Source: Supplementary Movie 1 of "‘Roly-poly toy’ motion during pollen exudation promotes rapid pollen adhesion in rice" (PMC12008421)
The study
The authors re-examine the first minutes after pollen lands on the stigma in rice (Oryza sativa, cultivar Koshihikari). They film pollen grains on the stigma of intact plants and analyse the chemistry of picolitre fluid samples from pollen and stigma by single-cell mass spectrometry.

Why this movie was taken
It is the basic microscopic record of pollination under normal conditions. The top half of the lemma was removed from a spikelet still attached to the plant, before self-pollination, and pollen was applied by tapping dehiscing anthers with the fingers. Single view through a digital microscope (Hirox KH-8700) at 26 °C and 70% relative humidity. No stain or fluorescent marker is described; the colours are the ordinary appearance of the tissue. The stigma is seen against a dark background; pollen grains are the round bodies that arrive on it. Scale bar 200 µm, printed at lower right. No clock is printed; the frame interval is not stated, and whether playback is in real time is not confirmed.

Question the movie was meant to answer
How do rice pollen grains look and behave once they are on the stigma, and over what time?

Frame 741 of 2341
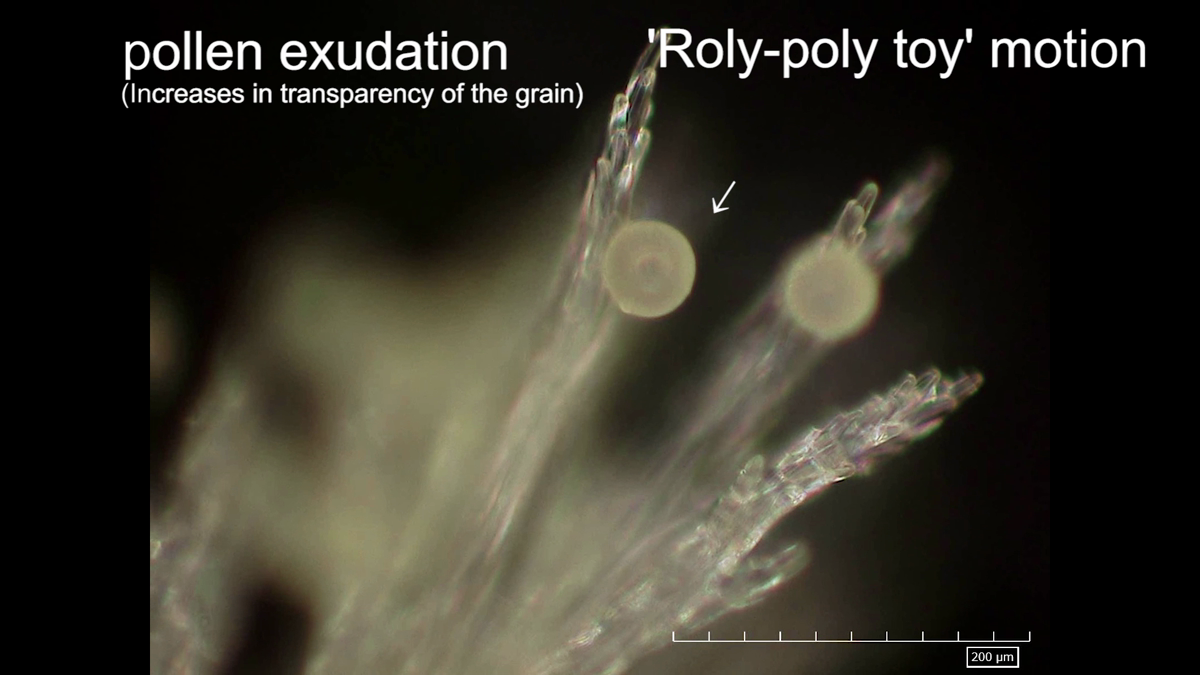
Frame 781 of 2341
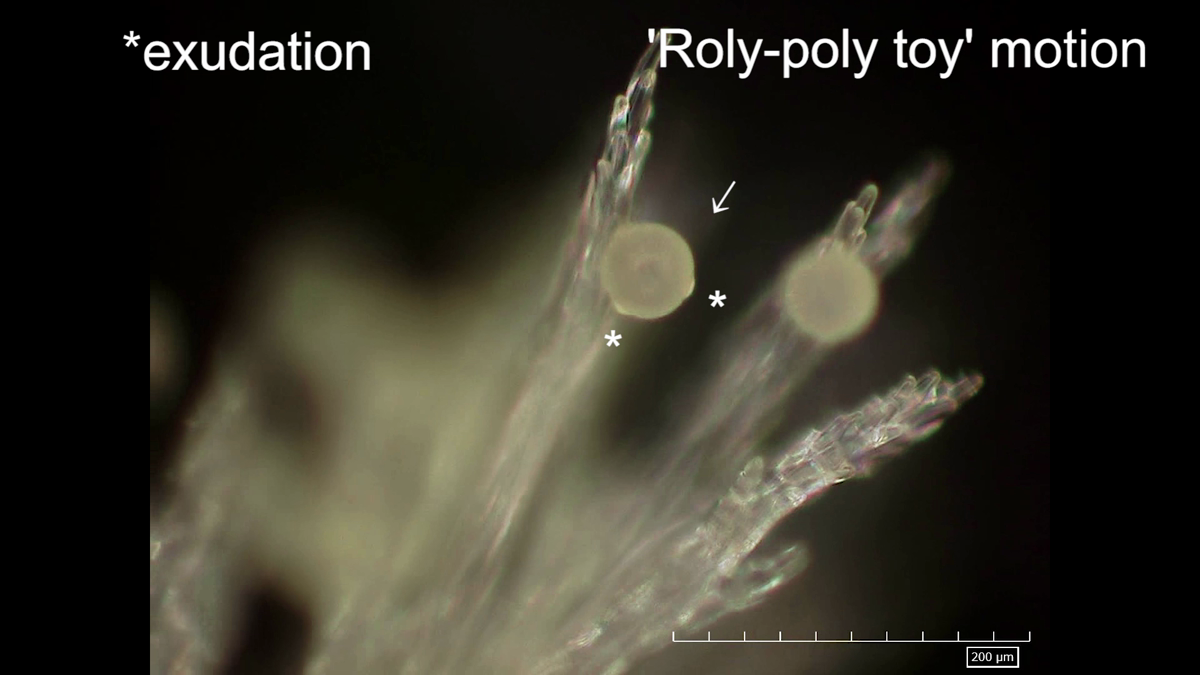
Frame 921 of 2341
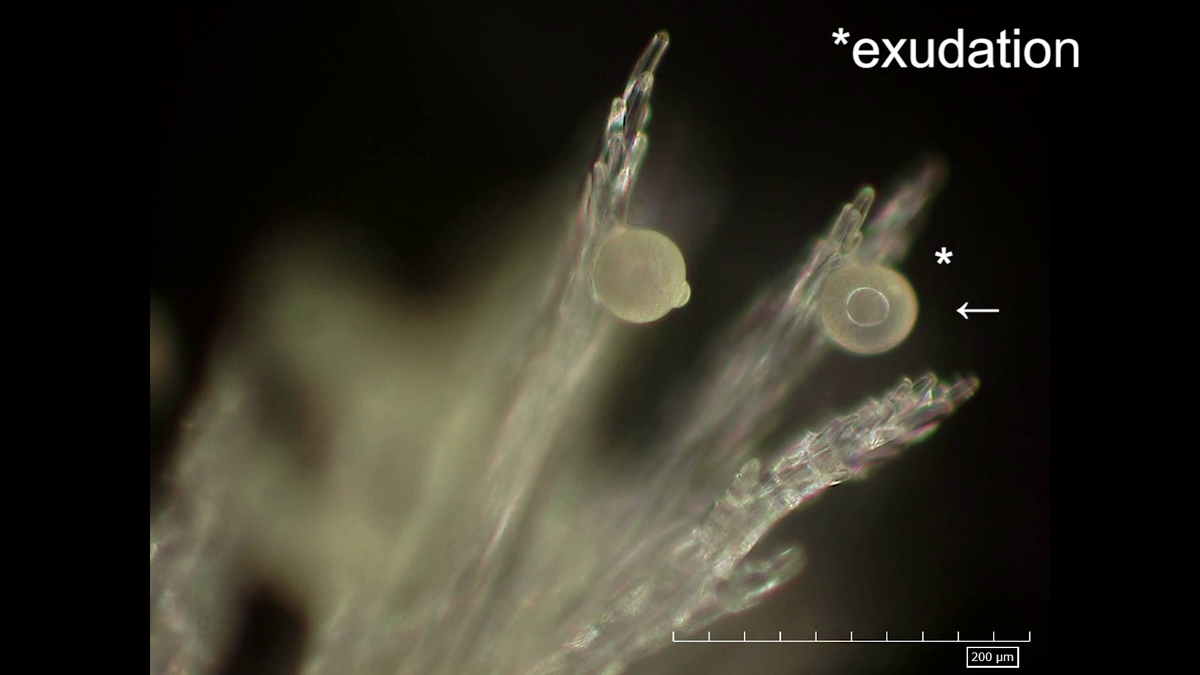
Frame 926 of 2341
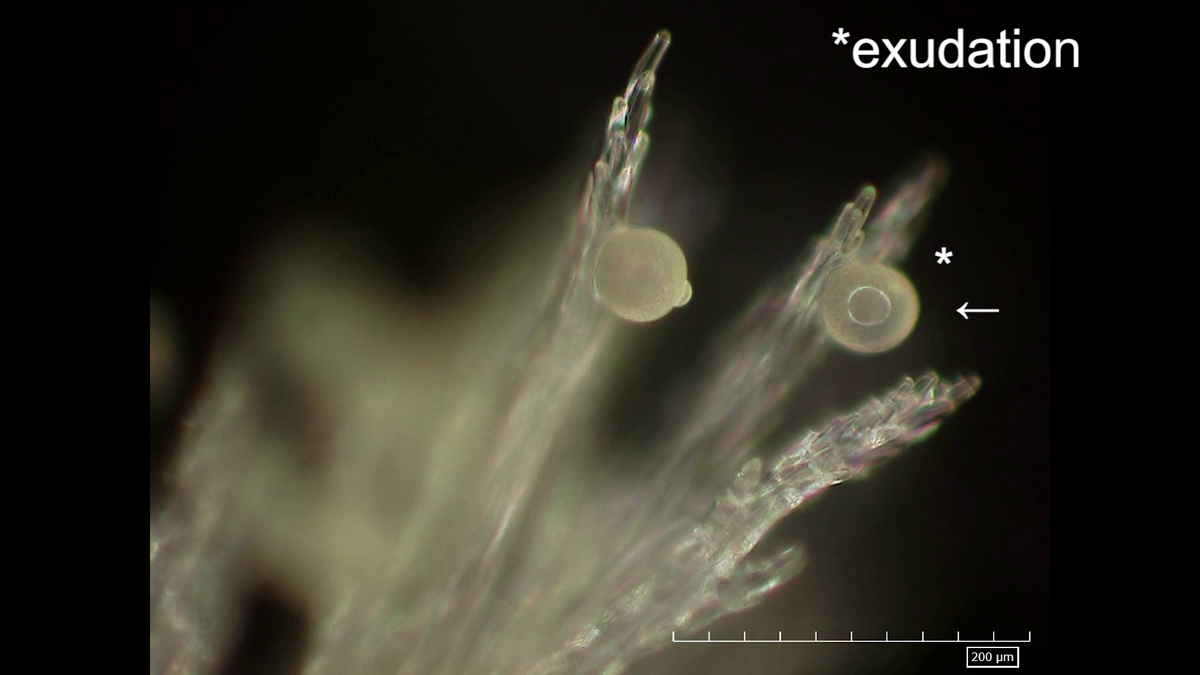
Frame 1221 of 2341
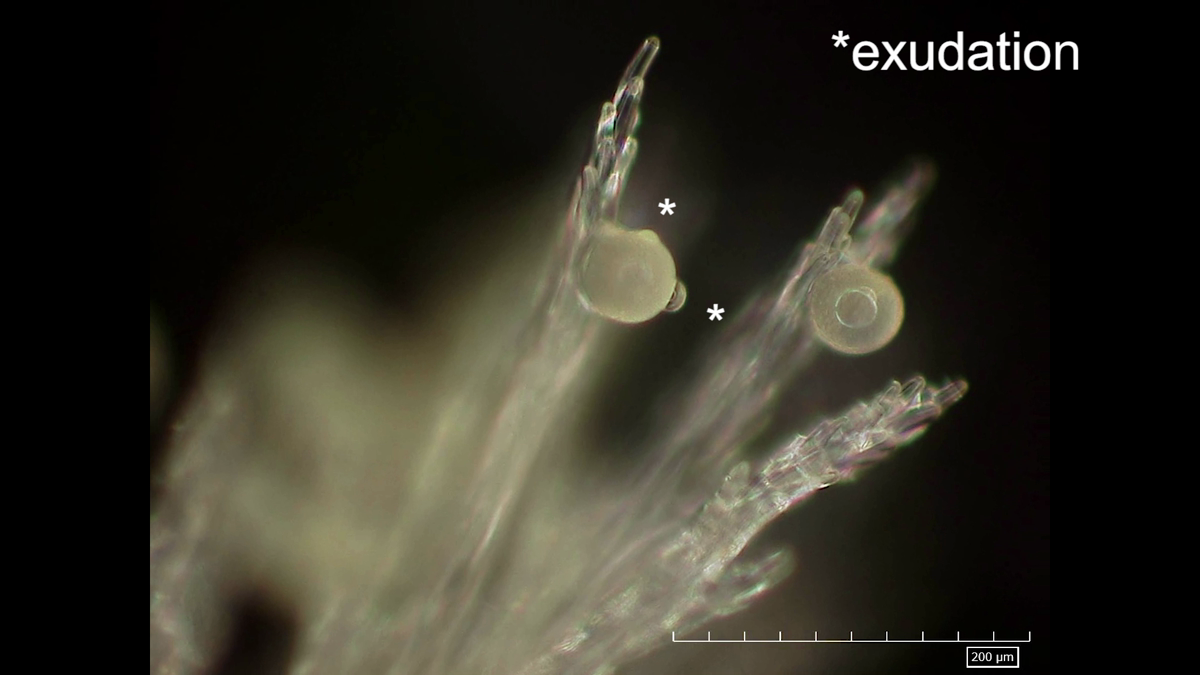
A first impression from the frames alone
Grains lose far more volume than the visible exudate holds, when net hydration is expected. In the frames, both grains narrow by about 5-6% after their responses begin and then hold near 52 µm. The side grain's width was steady before its response. If the grains stay spherical, that is roughly 15% of volume (over 10 pL), whereas the visible dome holds about 1 pL. Pollen on a dry stigma is generally expected to gain water. One inference is that the response opens a fast water-loss route (exudation plus evaporation, or transfer into the stigma) before any rehydration. Simple drying at 70% humidity, or flattening along the line of sight, could contribute. The steady width before the response argues against simple drying from landing.

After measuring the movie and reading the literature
Rice pollen shrinks as it sweats on stigma
Once rice pollen starts to sweat on the stigma it loses about one seventh of its volume, as the authors already plotted; in one grain the visible droplets seem to hold only part of that, but where the rest goes cannot be told from this movie.

A grass pollen grain reaches the stigma already hydrated. The first reader saw both grains narrow once they begin to sweat, and asked why they lose more volume than the droplet holds. Three tests that would settle this cannot be run here: an orthogonal view, a humidity series and a measurement of the fluid hidden under the grain.

The narrowing is solid in one of two grains. The left grain measures 54.2-54.7 µm before its response, starts to fall at frames 760-780, and settles at 51.5-52.0 µm. If it is a sphere, it loses 12-13 pL, about 15%. Imposed shrinkage and blur show that the method can see such a change, and the stigma keeps its scale. The right grain is out of focus before it responds. From its first sharp frames all four arc choices fall by 3.8-5.3%, but its absolute size depends on the arc and later values disagree.

The left grain's main droplet reaches 1.7 pL, and only 0.17 pL when about 5 pL is already gone. This is a shortfall in visible fluid, in one grain. The foot is not included; in Movie 3 a foot is a broad meniscus that could hold several picolitres.

The source paper already holds the main result. Fig. 2F shows seven grains falling to 85.3% of volume in two minutes and then partly recovering, and Fig. S3B shows two more series. The authors set this against hydration in Arabidopsis, so the surprising direction is their own point. They count the whole loss as exudate.

Their controls pull both ways. Two of two grains in oil form droplets without resolvable narrowing, which suggests that water must escape to air or stigma. Two of two grains on tape end smaller, which meets the first reader's refutation test for a stigma-dependent loss. Yet the tape grain measured at 50 s had lost only 2-3% of its height, and wild-type pollen on glass takes about 30 min; that speaks against fast evaporation. Coat-deficient rice pollen does start to shrink 18.5 s after contact and recovers in moist air. All panel readings are by eye.

I could not reproduce the shrinkage in the other movies: Movie 2 is flat in one grain and within noise in the other, and the Movie 3 grain, already adhered, widens by 1.5%.

The shrinkage is therefore known. Its assignment entirely to exudate is open to question, but evaporation, uptake and hidden exudate cannot be separated here.

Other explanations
1. All lost volume is exudate, as the paper says (14.7%), hidden in foot and papillae: about 20% as the whole account. For: large foot in Movie 3; little early shrinkage on tape. Against: visible dome 1.7 pL of 12-13; no resolved narrowing in oil. A film on the grain lies inside the outline and cannot hide loss.
2. Simple drying from landing as the whole account: about 5%. Against: no fall over frames 589-750 in the left grain, then a fall with exudation. Untested in the right grain.
3. Shape change in depth: about 5%; an outline narrowing would need elongation along the line of sight. Untested.
4. Focus or scale artefact: under 5% for the left grain; focus cannot be excluded for part of the right grain's fall.

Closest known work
PMC12008421 (source, opened): same shrinkage, size, order and spherical assumption, in seven grains; differs by assigning it all to exudate. What is left as new is only the droplet estimate in one grain.
PMC5807508 (opened, passages): nearest other paper. Wild-type rice pollen exudes and shrinks on glass over about 30 min at 30-60% humidity; coat mutants shrink from 18.5 s on the stigma and recover above 80%. No volume budget.
PMC7465243 (opened, passages): review; wall microchannels favour dehydration in air.
Heslop-Harrison's rye study, cited by the source as consistent, was not found and not read.

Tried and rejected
First tracker lost the left grain at a caption arrow near 1341 and was discarded. Short single-arc fits of the left grain were unstable. First Movie 3 tracker failed; a template-anchored one worked until probe contact, then lost the grain by frame 681; its circle misses part of the stigma-side edge. Movie 2 circle and colour measures could not resolve the changes the authors traced. Magnification change rejected for the left grain, but scale dips to 0.986-0.994 at 1400-1850, so small re-swelling cannot be judged. Rates not relied on: cuts are possible (frame 1545). My earlier reading that evaporation is the chief sink was weakened after panel H of Fig. S1 and the Movie 3 foot.

